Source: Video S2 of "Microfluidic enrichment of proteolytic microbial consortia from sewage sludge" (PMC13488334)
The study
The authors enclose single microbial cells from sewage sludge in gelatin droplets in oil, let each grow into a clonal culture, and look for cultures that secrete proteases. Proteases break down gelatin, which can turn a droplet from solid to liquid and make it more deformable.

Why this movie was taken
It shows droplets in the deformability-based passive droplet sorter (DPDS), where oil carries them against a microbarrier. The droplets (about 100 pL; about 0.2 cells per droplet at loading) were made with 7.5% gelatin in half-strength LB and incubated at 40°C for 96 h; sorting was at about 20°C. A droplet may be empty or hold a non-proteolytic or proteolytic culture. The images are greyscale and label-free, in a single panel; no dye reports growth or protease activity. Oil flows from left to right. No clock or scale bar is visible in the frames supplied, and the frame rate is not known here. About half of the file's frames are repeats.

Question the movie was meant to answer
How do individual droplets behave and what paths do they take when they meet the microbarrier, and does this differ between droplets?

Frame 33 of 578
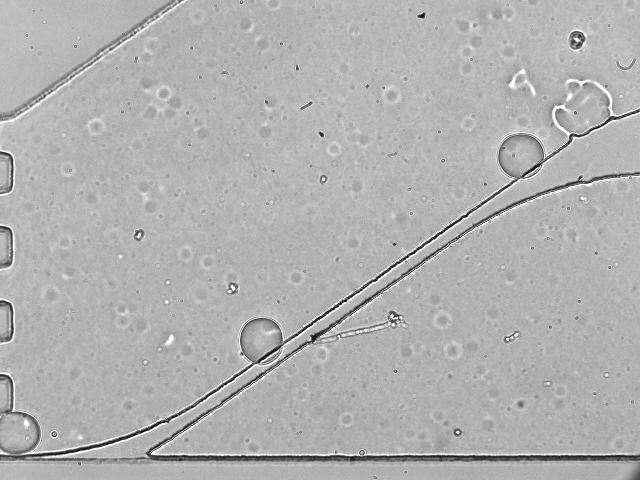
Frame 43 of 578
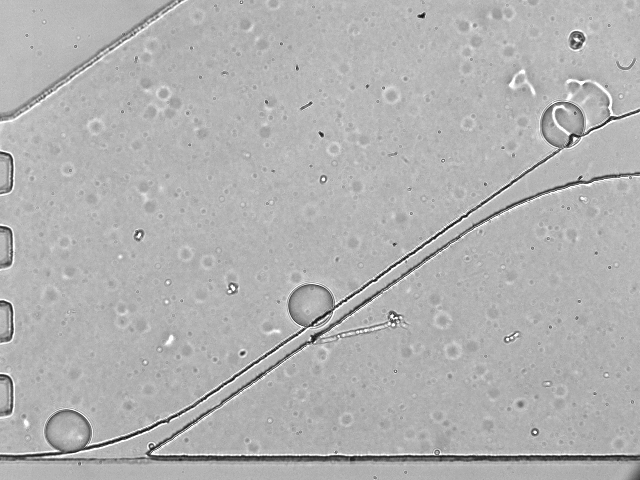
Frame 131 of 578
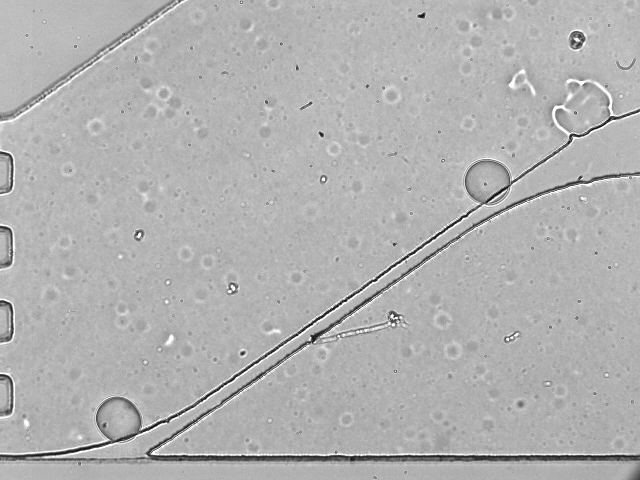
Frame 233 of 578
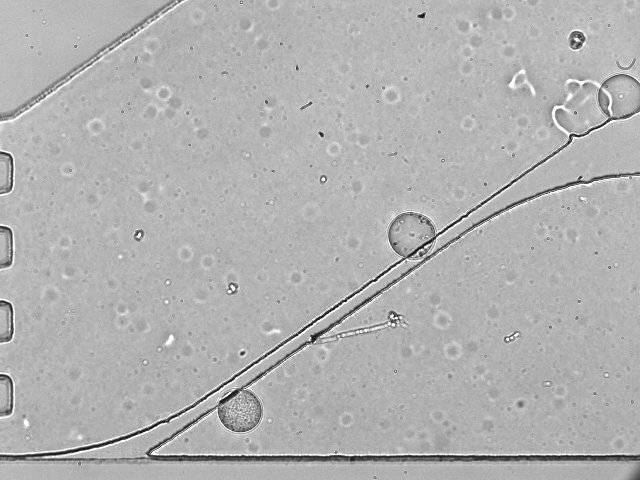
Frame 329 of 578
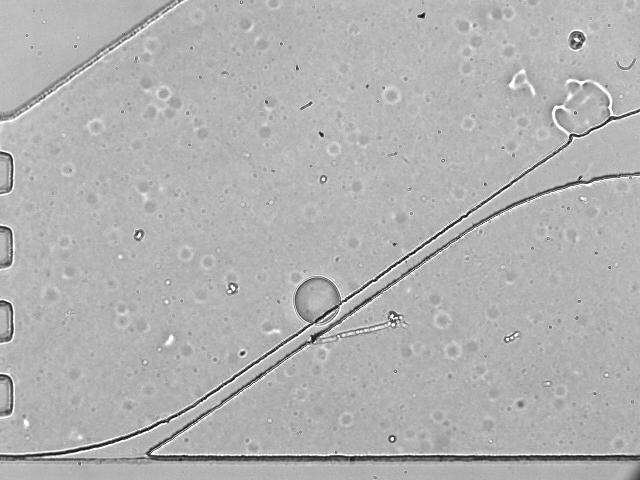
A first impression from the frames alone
Guided droplets with visible contents travel more slowly than most clear ones at matched positions. Frames: I read centre positions from the contact sheets over roughly the same middle stretch. Five clear or nearly clear droplets agree within about 3% in mean speed (frames 33-83, 149-198, 313-363, 428-478, 494-544; the 149-198 one carries a dark speck). The granule-bearing guided droplet (395-461) is about 20% slower, and the clear droplet behind it closes much of the gap between frames 413 and 478. The first clumped droplet (198-247) is about 8% slower. The last clumped one (544-577) is about 14% slower than the clear droplet ahead was on that stretch. One clear droplet is also slow (next finding). Note 10 saw no effect of growth on speed, but it compared two droplets at different barrier positions over the same interval. Inference: a gel weakened below the crossing threshold may press deeper into the gap and feel more drag, so climb speed could be a graded readout of partial proteolysis that the cross/no-cross outcome misses. Larger size, clumps changing the surface, or changing oil flow could also do this.

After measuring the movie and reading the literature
Some guided gel droplets ride deeper and slower
Among nine solid gel droplets that were tracked as they were steered along a barrier, those that sank further into the gap beside it climbed more slowly. Two of the three with visible microbes were clearly slow, but one of six clear droplets was mildly slow too, so the movie cannot say whether partial digestion of the gel is the cause.

The test that matters could not be run: nothing in this movie measures gel softness or protease activity, and the only other movie has no barrier. What follows is about motion.

The sorter asks whether each gel droplet slips beneath the barrier or rides along it. The finding claims that riders with visible microbes climb more slowly. I tracked eleven droplets and compared nine riders. Repeated frames are not a problem. Two of three droplets with contents are clearly slow: the granular one by 21%, the last clumped one by 13% over the part filmed. The third is 4% slow, less than one of six clear droplets at 6%. The grouping gives p of 0.024 to 0.036, but 0.07 to 0.11 without the granular droplet, and the same movie suggested it. The amount of visible contents does not rank with speed.

Depth orders the riders better. On the lower barrier, slower droplets sit further into the gap (rank correlation 0.95, n=9; 0.89, n=7, without the two slowest). Size, roundness or approach speed do not remove this. It weakens higher up: 0.74, n=8, and 0.61, p=0.15, without the granular droplet. Within droplets the link is positive in nine of nine, but clearly above shifted copies in only five. Oil flow is unlikely, since the next droplet moved normally while the granular one was slow.

Why some sit deeper is inference. The granular droplet is rounder than all six clear ones and the largest. A stiff larger bead should sit further out, so size alone predicts the wrong direction. Yet its granules turn together near centre and rim, so it is still a gel. The slow clear droplet needs another cause, such as uneven gelling, shape or an unseen culture. The paper reports no proteolytic colonies from the negative outlet, though its mock test found Pseudomonas reads there.

The source text, the Fig 3 and Fig 4 legends and the supplement treat sorting as two outcomes and do not give rider speed or depth in what I read; the figure images could not be opened. The nearest paper uses ridge speed of cells as a stiffness readout, with stiff cells slower.

I keep a narrow claim: in nine riders of one movie, deeper went with slower on the lower barrier. The link to microbes is suggestive. Partial proteolysis is one of several untested causes, about one in five.

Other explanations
1. Size. For: d7 is the largest (23.67 px radius before the barrier, others 22.36-23.21). Against: speed does not rank with radius in all nine (rho -0.33, p=0.38) at x=260-360, though it nearly does at x=180-260 (-0.65, p=0.058; -0.50, p=0.21 without d7); removing size leaves the depth link at 0.95. Contributor for d7, about 40%; general cause, 15%.

2. Shape: faceted beads bump over the edge, round ones seat deeper. For: clear beads look faceted and rounder beads are slower (rho 0.72, p=0.03, n=9; 0.62-0.67, p=0.07-0.10 without d7). Against: removing roundness leaves the depth link at 0.93. About 25% as the reason for depth.

3. Cells or clumps changing the surface. For: 2 of 3 with contents are clearly slow. Against: clear d2; texture does not rank with speed. About 15%.

4. Oil flow or spacing. Against: d8 normal in the same frames as slow d7. Under 5%. The check was made for one pair.

5. Tracking artefact. Against: two kinds of centre and an edge profile agree; no repeats. Under 5%.

6. Uneven gelling unrelated to microbes. It covers clear d2. Untested, about 35%.

7. Height in the channel. Droplets float in this oil (supplement), so the height at which a droplet meets the barrier may differ. One focal plane cannot test this; about 10%.

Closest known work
Nearest: PMC5802930 (opened). Tracks cells over diagonal ridges; speed on ridges depends on stiffness and size, and the slope is offered as a stiffness readout. Same: speed at a ridge as a mechanical readout, and larger is slower. Differs: cells that pass over ridges, with stiff cells the slow ones, which is opposite in sign to the softness reading here.

PMC11465220 (opened): the same sorter. Tracks centroids; volume and flow rate decide sorting; 1.5-7.5% gelatin droplets are all rejected; E. coli droplets behave as negatives like empty ones. In the passages read it reports outcome, not speed or depth of rejected droplets.

PMC3797716 (opened): stiff cells follow diagonal ridges and soft cells follow the flow. Same guided-or-crossing physics; no gel droplets.

PMC6215178 (abstract only): rail sorting by droplet size, independent of viscosity and surface tension.

Seen only as citations: the double-rail agarase sorter (Muta and colleagues) and the droplet-ovalization paper (Potenza 2025).

Left as new: a depth-speed relation among rejected gelatin droplets, n=9 in one movie.

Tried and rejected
Repeated frames as the cause (none found). Oil-flow change (d8 normal). Slow arrival (d7 fastest; approach speed does not rank with climb speed, rho -0.40, p=0.29). A liquid d7 (granules turn as one body). Size as the general cause. Amount of contents as a graded predictor. Texture-linked deformation in Video S1 (none, weak measure).

Replaced: the ring-minimum fit, which jumped for d7 at x=380-430, by outer-edge fits and mask centroids. The earlier within-droplet correlation used overlapping windows (0.48-0.75); non-overlapping windows give a weaker and more uneven result (0.17-0.78). My first report called d7 rounder than most clear droplets; it is rounder than all six.

